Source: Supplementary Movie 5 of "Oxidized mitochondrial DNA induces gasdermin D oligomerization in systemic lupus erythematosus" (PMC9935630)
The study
The authors study how neutrophils die and release DNA in lupus, and whether the pore-forming protein gasdermin D (GSDMD) plays a part. They use patient cells and mouse models, including mice given pristane oil to induce a lupus-like disease.

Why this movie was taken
It is two-photon imaging of the kidney in a living, anaesthetised, pristane-treated wild-type mouse; a companion movie shows a pristane-treated mouse lacking Gsdmd. Three probes were injected intravenously 10 min before imaging: Qtracker 655 (blood vessels), Sytox Green (DNA that the dye can reach, as in dying cells or outside cells) and PE-anti-Ly6G (neutrophils). The colour key is not given; probably Sytox Green is green, Ly6G red and Qtracker grey-white, with overlap of green and red looking yellow. Single panel. The printed clock (h:min:s) runs from 0 to about 16 min 40 s, roughly 10 s per distinct frame. Scale bar 20 µm.

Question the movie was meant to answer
Are there Sytox Green-positive neutrophils in the kidney of this mouse, where are they, and what do they do over time?

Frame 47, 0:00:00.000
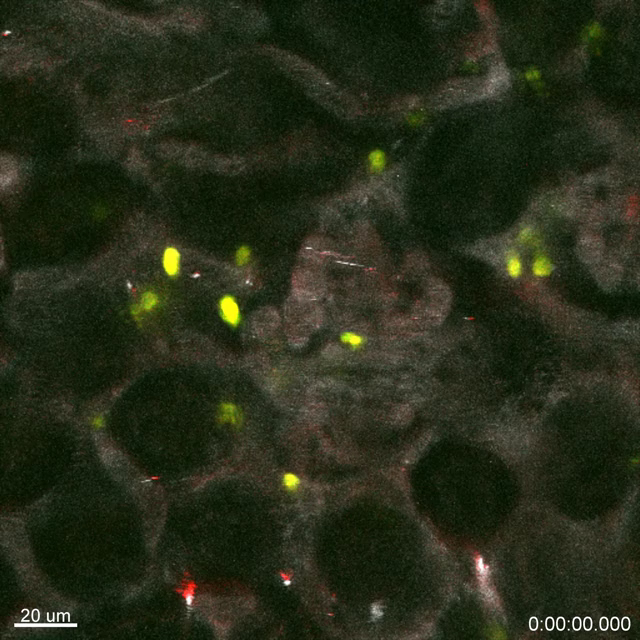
This is the renal cortex of a living mouse. Blood enters the glomeruli, the lobed capillary tufts at the centre and right edge, where plasma is filtered into Bowman's space. It then passes into peritubular capillaries, which run as Qtracker-filled channels between the tubules, seen here as dark, unlabelled profiles about 35 µm wide. Neutrophils normally pause in these narrow vessels; in resting mouse glomeruli they stay about 3.5 minutes on average (PMC10909409). In pristane-induced lupus they are known to become activated, and some die and release DNA. Sytox Green cannot cross an intact plasma membrane, so it tests whether a cell has become permeable, as GSDMD pores or other lytic death could make it, or has expelled its DNA.

Both tufts carry Qtracker, so they are perfused, and short streaks in the central one probably come from material moving in the blood. Fifteen to twenty Sytox-positive bodies, depending on how many dim ones are counted, are already present, so permeabilisation preceded the recording. Only one lies clearly within the central tuft; the rest sit beside the tufts and among the tubules. Most also carry Ly6G-channel signal, which suggests dying neutrophils, though spillover of bright Sytox could mimic it and some could be endothelial or epithelial nuclei. Most are compact, about 4–10 µm, with DNA still condensed, and I see no extended strands.

A body bright for Ly6G, with Qtracker at one end but no Sytox, sits in a peritubular vessel at the lower left. At roughly 6–8 µm it is the best candidate for an intact neutrophil.

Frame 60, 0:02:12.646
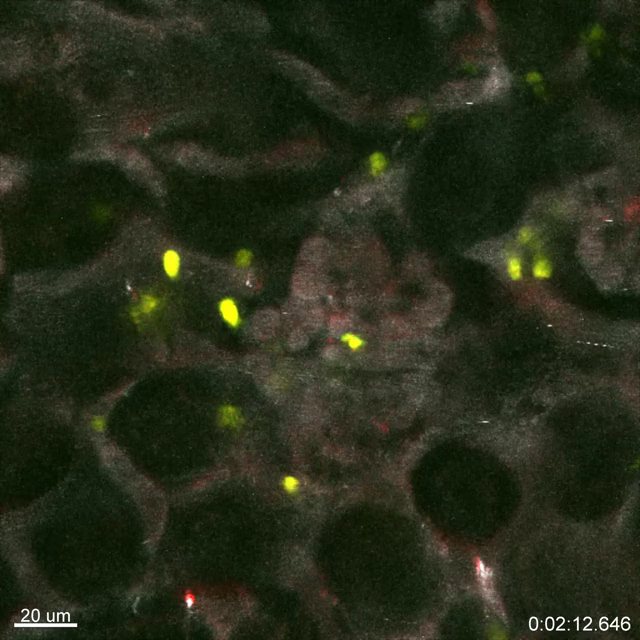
The permeabilised cells stay where they are while blood keeps moving past them. Over two minutes the Sytox-positive bodies hold their positions, shapes and approximate brightness, so these cells are neither crawling nor being carried off. They are probably stuck in or against vessel walls, or already outside the vessels. The ragged body left of the central tuft has a diffuse halo, which could be loosened chromatin or out-of-focus signal, but it shows no clear spreading.

Several Sytox-negative, Ly6G-labelled bodies are held as well. The bright one in the lower-left peritubular vessel keeps its place for two minutes, which fits an arrested live neutrophil, then shrinks sharply at 2:12 as if leaving. In the central tuft, beside its Sytox-positive body, a fainter patch 5–6 µm across appears by 0:41 and is still there at 2:12, probably a neutrophil pausing in a capillary loop, although platelets or trapped antibody could look similar. By 0:51 a spot about 3 µm across lodges in the dimmer loops just below the tuft and stays; it is small for a whole cell.

Other material moves: streaks appear at new places each time, and a Qtracker-bright spot in the tuft lodges for about 40 seconds, then leaves. No cell visibly becomes Sytox-positive.

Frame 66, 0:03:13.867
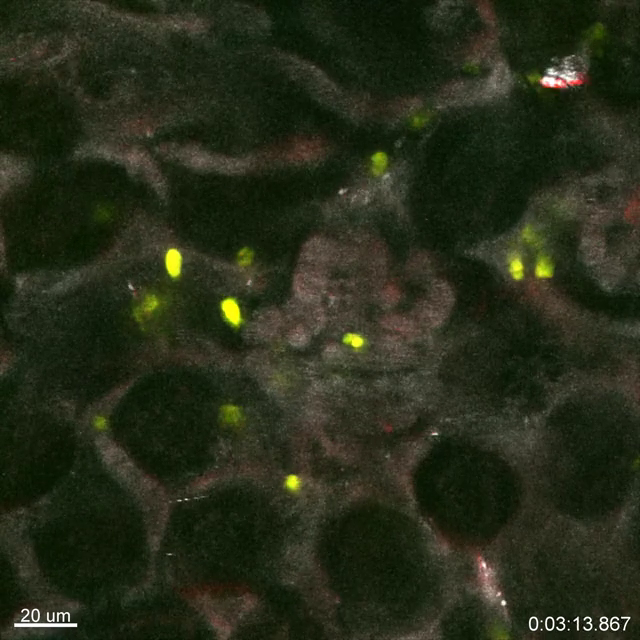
Two arrested, Ly6G-labelled bodies leave within the same few seconds, while the dying cells remain in place with their DNA still compact. By 2:22 the bright body in the lower-left peritubular vessel, held there since the start, has gone, and so has the fainter patch beside the central tuft's Sytox-positive cell. Both departures take about ten seconds, and neither body took up Sytox first. Intact neutrophils released back into the flow would fit, as would other lodged blood-borne material. The small Ly6G-channel spot below the tuft stays.

In the tuft's right lobe a weak Ly6G-channel patch becomes steadier from about 3:03, above the surrounding loops; it could be a newly paused cell or bound antibody.

At the end, a body about 15 µm across, bright for Qtracker and the Ly6G channel, abruptly appears beside a Sytox-positive body near the upper right. Its arrival in under ten seconds suggests delivery by blood rather than crawling. It is probably a cell or platelet-cell clump carrying tracer, or aggregated probe; it shows no obvious Sytox signal. Similar material persists in a peritubular capillary at the lower right, suggesting local lodging. Every Sytox-positive body persists without clear spreading, so neither fresh permeabilisation nor DNA release is visible in this minute.

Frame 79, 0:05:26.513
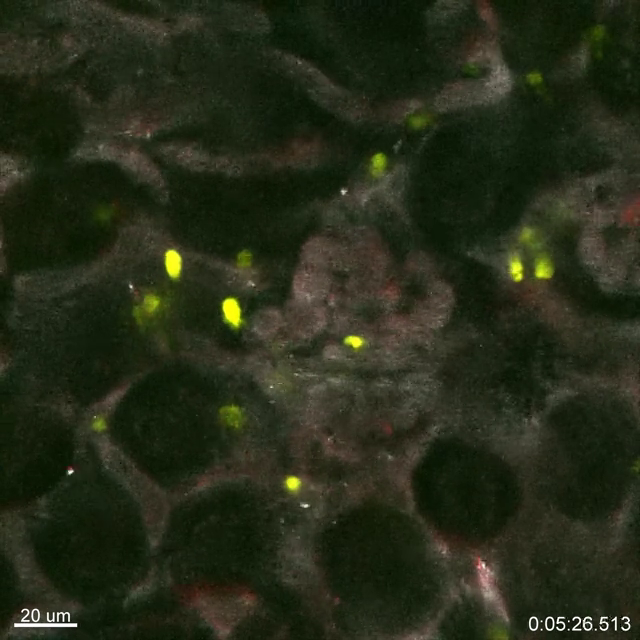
The dead or dying cells stay anchored for another two minutes, and the blood clears the large body that had just arrived. That body, bright for Qtracker and the Ly6G channel, is gone within about 10 seconds, while the Sytox-positive body beside it stays. It was therefore passing material rather than an arrested cell, and it did not carry the dying cell away. A small Ly6G-channel spot above the central tuft is similarly brief.

Some material is held. The Qtracker and Ly6G-channel signal in the lower-right peritubular capillary persists throughout, so it is probably adherent cells, platelets or trapped probe in a slow-flowing segment. The Ly6G-channel patch in the central tuft's right lobe keeps the same place for the whole interval, so a retained, Sytox-negative neutrophil is possible, as is bound antibody. The small Ly6G-channel spot in the loops below the tuft also stays, now for more than four minutes, with a Qtracker-bright point beside it.

No new cell becomes Sytox-positive, and the existing DNA neither spreads nor forms strands, which suggests stable remnants rather than ongoing release.

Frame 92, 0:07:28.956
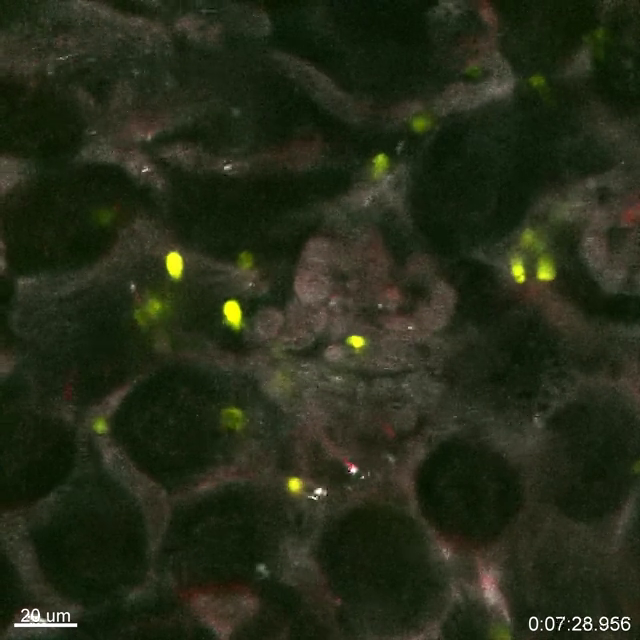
The Sytox-positive cells remain fixed remnants, while the blood keeps bringing and removing material around them. Over these two minutes none is lost, no new cell becomes permeable and no DNA strand extends. One dim body over a tubule now looks hollow, but the tissue has shifted slightly, so a change of focal plane is likelier than chromatin opening.

A body bright for the Ly6G channel and Qtracker enters a peritubular vessel at the lower left and is gone within 20 seconds, too brief for firm adhesion. Near the end, Qtracker-bright clumps, one with Ly6G-channel signal, appear close to the Sytox-positive body below the central tuft. They could be leukocytes or platelet aggregates slowing there, or aggregated probe; whether the dead cell helps catch them cannot be judged yet.

The Ly6G-channel patch in the tuft's right lobe keeps its place throughout, which strengthens the case for something retained, though it shows no crawling that would identify a live neutrophil. In the lower-right capillary, sharp Qtracker flecks fade but Ly6G-channel signal stays, so only part of that material is firmly held.

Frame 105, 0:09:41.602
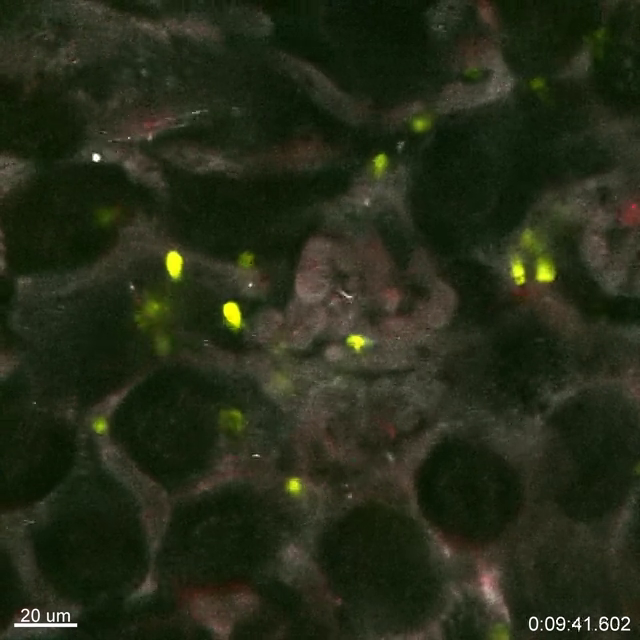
Blood-borne material again lodges and breaks free, while the Sytox-positive cells stay put. Of the two clumps below the central tuft, the Qtracker-only one clears within about 20 seconds. The one with Ly6G-channel signal holds one spot for about two minutes, is still there at 9:31, and is gone at 9:41. That outlasts simple transit and suggests reversible arrest in a narrow capillary. At about 3–4 µm it is small for a whole neutrophil, so a platelet aggregate, cell fragment or clumped probe is at least as likely. It leaves while the nearby Sytox-positive body stays, so there is little sign that the dead cell captures it.

The Ly6G-channel patches in both tufts persist without crawling. The dying cell in the central tuft has a slightly ragged outline, but this varies from frame to frame and does not grow into a strand.

A second Sytox-positive spot now emerges from a broad haze just below the ragged body left of the tuft, while the ragged body itself keeps dimming. The Sytox-positive body above the central tuft also brightens. These changes are gradual and opposite in neighbouring cells, so a slow shift in focus explains them better than membranes failing now, although slow dye uptake cannot be excluded.

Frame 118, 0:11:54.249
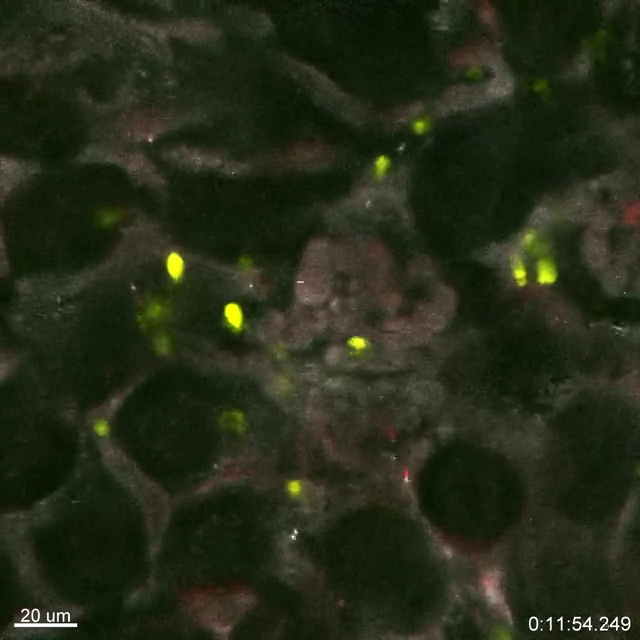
A new blood-borne body lodges in the narrow peritubular capillary beside the round tubule below and right of the central tuft, another case of arrest without visible membrane permeabilisation. One is there at 10:43 but not at 10:53; from 11:03 a body of the same appearance sits at the same spot and is still held at 11:54. Either it left the plane briefly or a second body stopped where the first had, which would mark a narrow point. It lies along the vessel, about 5 µm long but only 2 µm wide, and takes up no visible Sytox. Its Ly6G-channel signal lies at one end and its Qtracker at the other. The bodies lodged earlier show the same orientation, so an offset between channels is likelier than a polarised cell. It is slim for a whole neutrophil, so a squeezed cell edge, a fragment or a platelet-probe clump all fit. No Sytox-positive cell lies next to it, so arrest here does not need a dead cell as a trap.

The Ly6G-channel patch in the tuft's right lobe flickers but is not lost. The Sytox-positive cells remain fixed. The dying cell in the tuft looks rounder, so its ragged edge was not the start of DNA spreading. The spot below the ragged body keeps sharpening gradually, and no cell becomes permeable abruptly.

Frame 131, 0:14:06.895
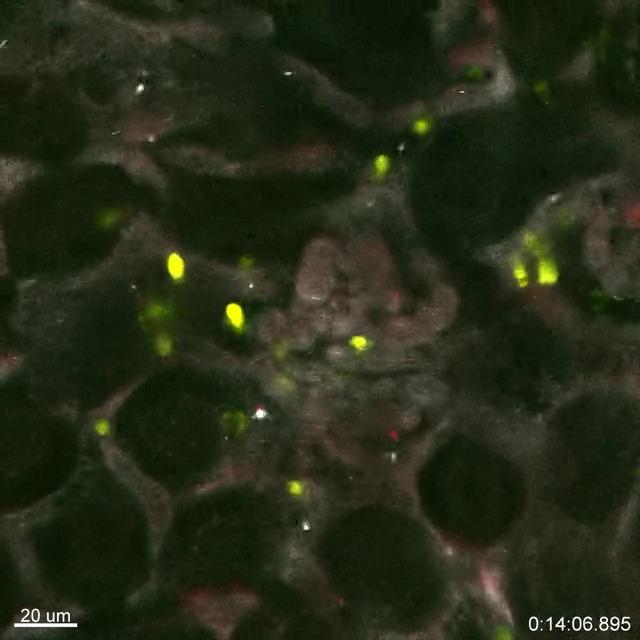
Arrest in the small vessels is again reversible, while the dead or dying cells stay fixed. The slim body beside the round tubule holds until 12:35 and is gone at 12:45, about a minute and a half of unbroken arrest without visibly taking up Sytox. At 12:25 long Qtracker and Ly6G-channel streaks cross the vessels above the tubules on the left, so a burst of material is passing. At that same moment another body, about 4 µm across, lodges below and left of the central tuft and stays for the rest of the interval. It is mostly Qtracker-bright, with Ly6G-channel signal at one edge, so a platelet or probe aggregate, or a cell fragment, fits better than a whole neutrophil. It sits near a dim Sytox-positive body without clear contact, which is weak evidence for trapping by dead cells.

The Ly6G-channel patch in the tuft's right lobe still flickers in place. The small Ly6G-channel spot in the loops below the tuft sharpens and stays, now for more than 13 minutes. A faint Sytox-channel patch grows slowly at the right-hand tuft's lower edge, but sharper capillary loops in the central tuft suggest a focus shift, so I would not call it fresh permeabilisation. No DNA strand extends.

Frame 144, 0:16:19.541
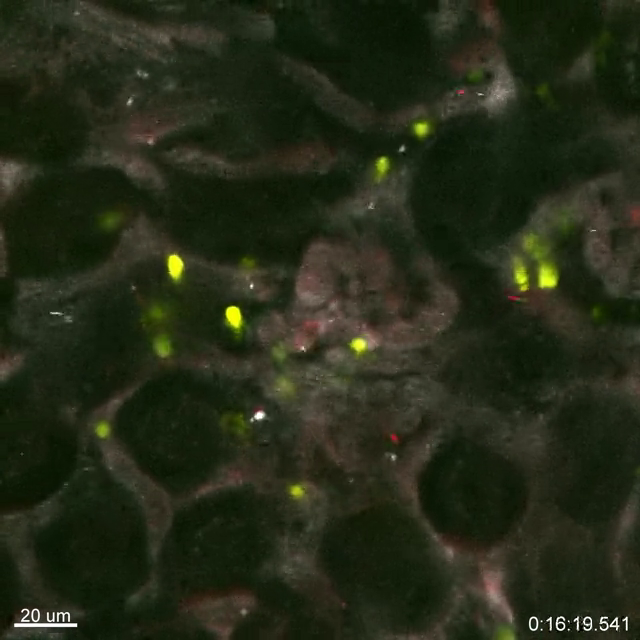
Blood delivers Ly6G-labelled cells to the tuft, while the Sytox-positive cells remain anchored and compact, so this recording mostly shows the aftermath of permeabilisation. In the central tuft's lower-left lobe a small Ly6G-channel patch appears at 16:09, having been absent at 15:59; by 16:19 the signal has advanced to fill the loop, about 7 µm across, with no Sytox uptake. An intact neutrophil entering a capillary loop and stopping fits this size and speed. The right-lobe patch fades again, as it has before.

A pale Qtracker and Ly6G-channel bulge lodges directly against the tuft's dying cell from about 15:28 and is still there at 16:19. It came within ten seconds while the neighbouring loops kept their sharpness, so a body held there is likelier than a focus change. A bright strand about 10 µm long between two Sytox-positive bodies at 15:38 is Qtracker-bright and gone by 15:48, so it is probably passing material, not released DNA.

The body below and left of the tuft stays lodged, now for nearly four minutes. The faint Sytox patch at the right-hand tuft's lower edge looks brighter and more compact, but a focus change remains possible. This movie alone cannot test GSDMD's role.

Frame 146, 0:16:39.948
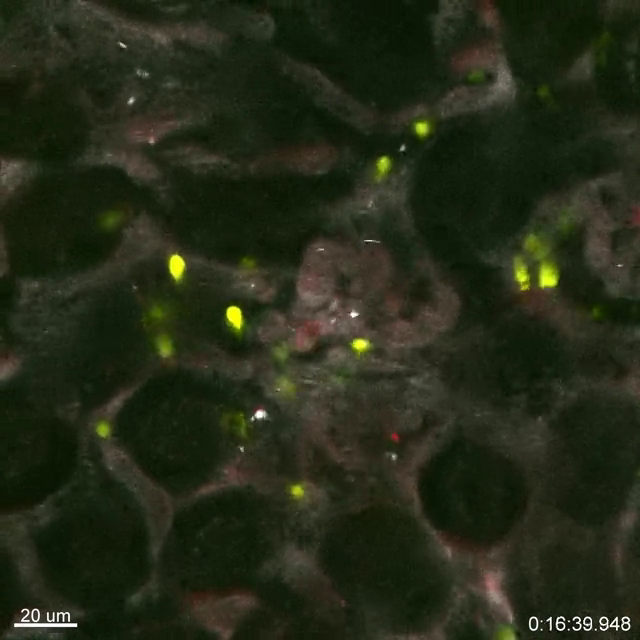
The glomerular tuft has now held Ly6G-labelled material for at least 30 seconds, which makes simple transit less likely. The patch in the central tuft's lower-left lobe, about 7–8 µm across, has been present since 16:09 and keeps its place from 16:19, without visible Sytox uptake. It is probably an intact neutrophil pausing in a capillary, though bound antibody remains possible and the recording ends before it leaves or dies.

By 16:29 a Qtracker-bright spot about 3 µm across lodges above the tuft's dying cell and is still there at 16:39, probably a platelet or probe aggregate. The pale bulge against that cell is there at 16:29 and gone at 16:39, while the dying cell and nearby loops look unchanged. It probably broke free after about a minute, so contact with a dead cell did not hold it firmly. The body below and left of the tuft remains, now lodged for just over four minutes.

The Sytox-positive cells end in place and mostly compact, with no DNA strands. Compared with the start, some have dimmed to about half while others have brightened, the one above the tuft about twofold; this mixture fits a slow change of depth better than new permeabilisation or dye loss. The movie therefore supports persistent dead or dying cells, probably including neutrophils, but does not capture how they died.

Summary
Glomerular and peritubular capillaries carry blood through the renal cortex, bringing neutrophils into channels narrow enough to make them pause. Sytox Green marks cells whose membrane has failed or whose DNA is exposed. Fifteen to twenty Sytox-positive bodies, most with Ly6G-channel signal, are present at 0:00. They stay anchored to 16:39, mostly as compact DNA, so their permeabilisation preceded the movie.

Sytox-negative, Ly6G-labelled bodies come and go around them. A neutrophil-sized one in the lower-left peritubular vessel is held from 0:00 and gone by 2:22; a patch in the central tuft is held from 0:41 to 2:12; another enters the tuft at 16:09 and is still there at the end. Smaller bodies lodge for one to two minutes and leave, one stays from 12:25 to the end, and a 3 µm Ly6G-channel spot below the central tuft stays from 0:51 to the end. A larger body at 3:13 clears within about 10 seconds.

Some Sytox bodies brighten and others dim over the 16 minutes. Spots emerge gradually below the ragged body left of the central tuft and at the right tuft's lower edge. Opposite trends in neighbouring cells point mainly to a slow change of depth.

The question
Partly. Sytox-positive bodies are clearly present from 0:00, and most carry Ly6G-channel signal, so many are probably dying or dead neutrophils. In the Gsdmd-deficient companion, Sytox-positive bodies carry much less signal in that channel, which argues against simple spillover if the settings matched; nonspecific antibody uptake by dead cells remains possible. Only one lies clearly within the central tuft; the others are beside the tufts or among the tubules, and one plane cannot show whether each is inside a vessel. They stay in place throughout, without crawling, washing away or extending DNA strands. In another movie of this study a Sytox-positive glomerular cell breaks into puncta within about 15 minutes, so release of that kind should have been noticeable here. The movie shows no convincing moment of permeabilisation. The companion's glomerulus shows no Sytox-positive body in its plane, but one field per genotype cannot establish GSDMD's role.

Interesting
1. The right-hand tuft keeps a Sytox-negative Ly6G-channel patch for the whole movie; it weakens at the end partly because the tissue drifts toward the edge of view. Neutrophils in resting glomeruli stay about 3.5 minutes on average, and longer in acute glomerulonephritis (PMC10909409), so 16 minutes would be unusually long retention, perhaps before dying; bound antibody is an alternative. Confidence is moderate for retention, low for identity. Neutrophil-reporter mice, isotype antibody and longer imaging would test this.

2. The ragged body left of the central tuft dims to less than half while a second Sytox spot sharpens below it out of a haze. A second dying cell coming into focus is likeliest; slow chromatin loosening is possible. Confidence is low. Z-stacks, DNase treatment and citrullinated-histone or elastase staining would separate these.

3. Blood-borne bodies lodge reversibly in small vessels, usually without touching a Sytox-positive cell; one that did, in the central tuft from about 15:28, left within about a minute. They could be neutrophils, platelet–neutrophil aggregates that briefly obstruct flow, or clumped probe. Their Ly6G signal is displaced the same way from Qtracker in most lodged bodies, probably a channel offset. Reversible lodging is fairly certain; identity is not. Platelet labelling, platelet depletion and probe-only controls in healthy mice would help.

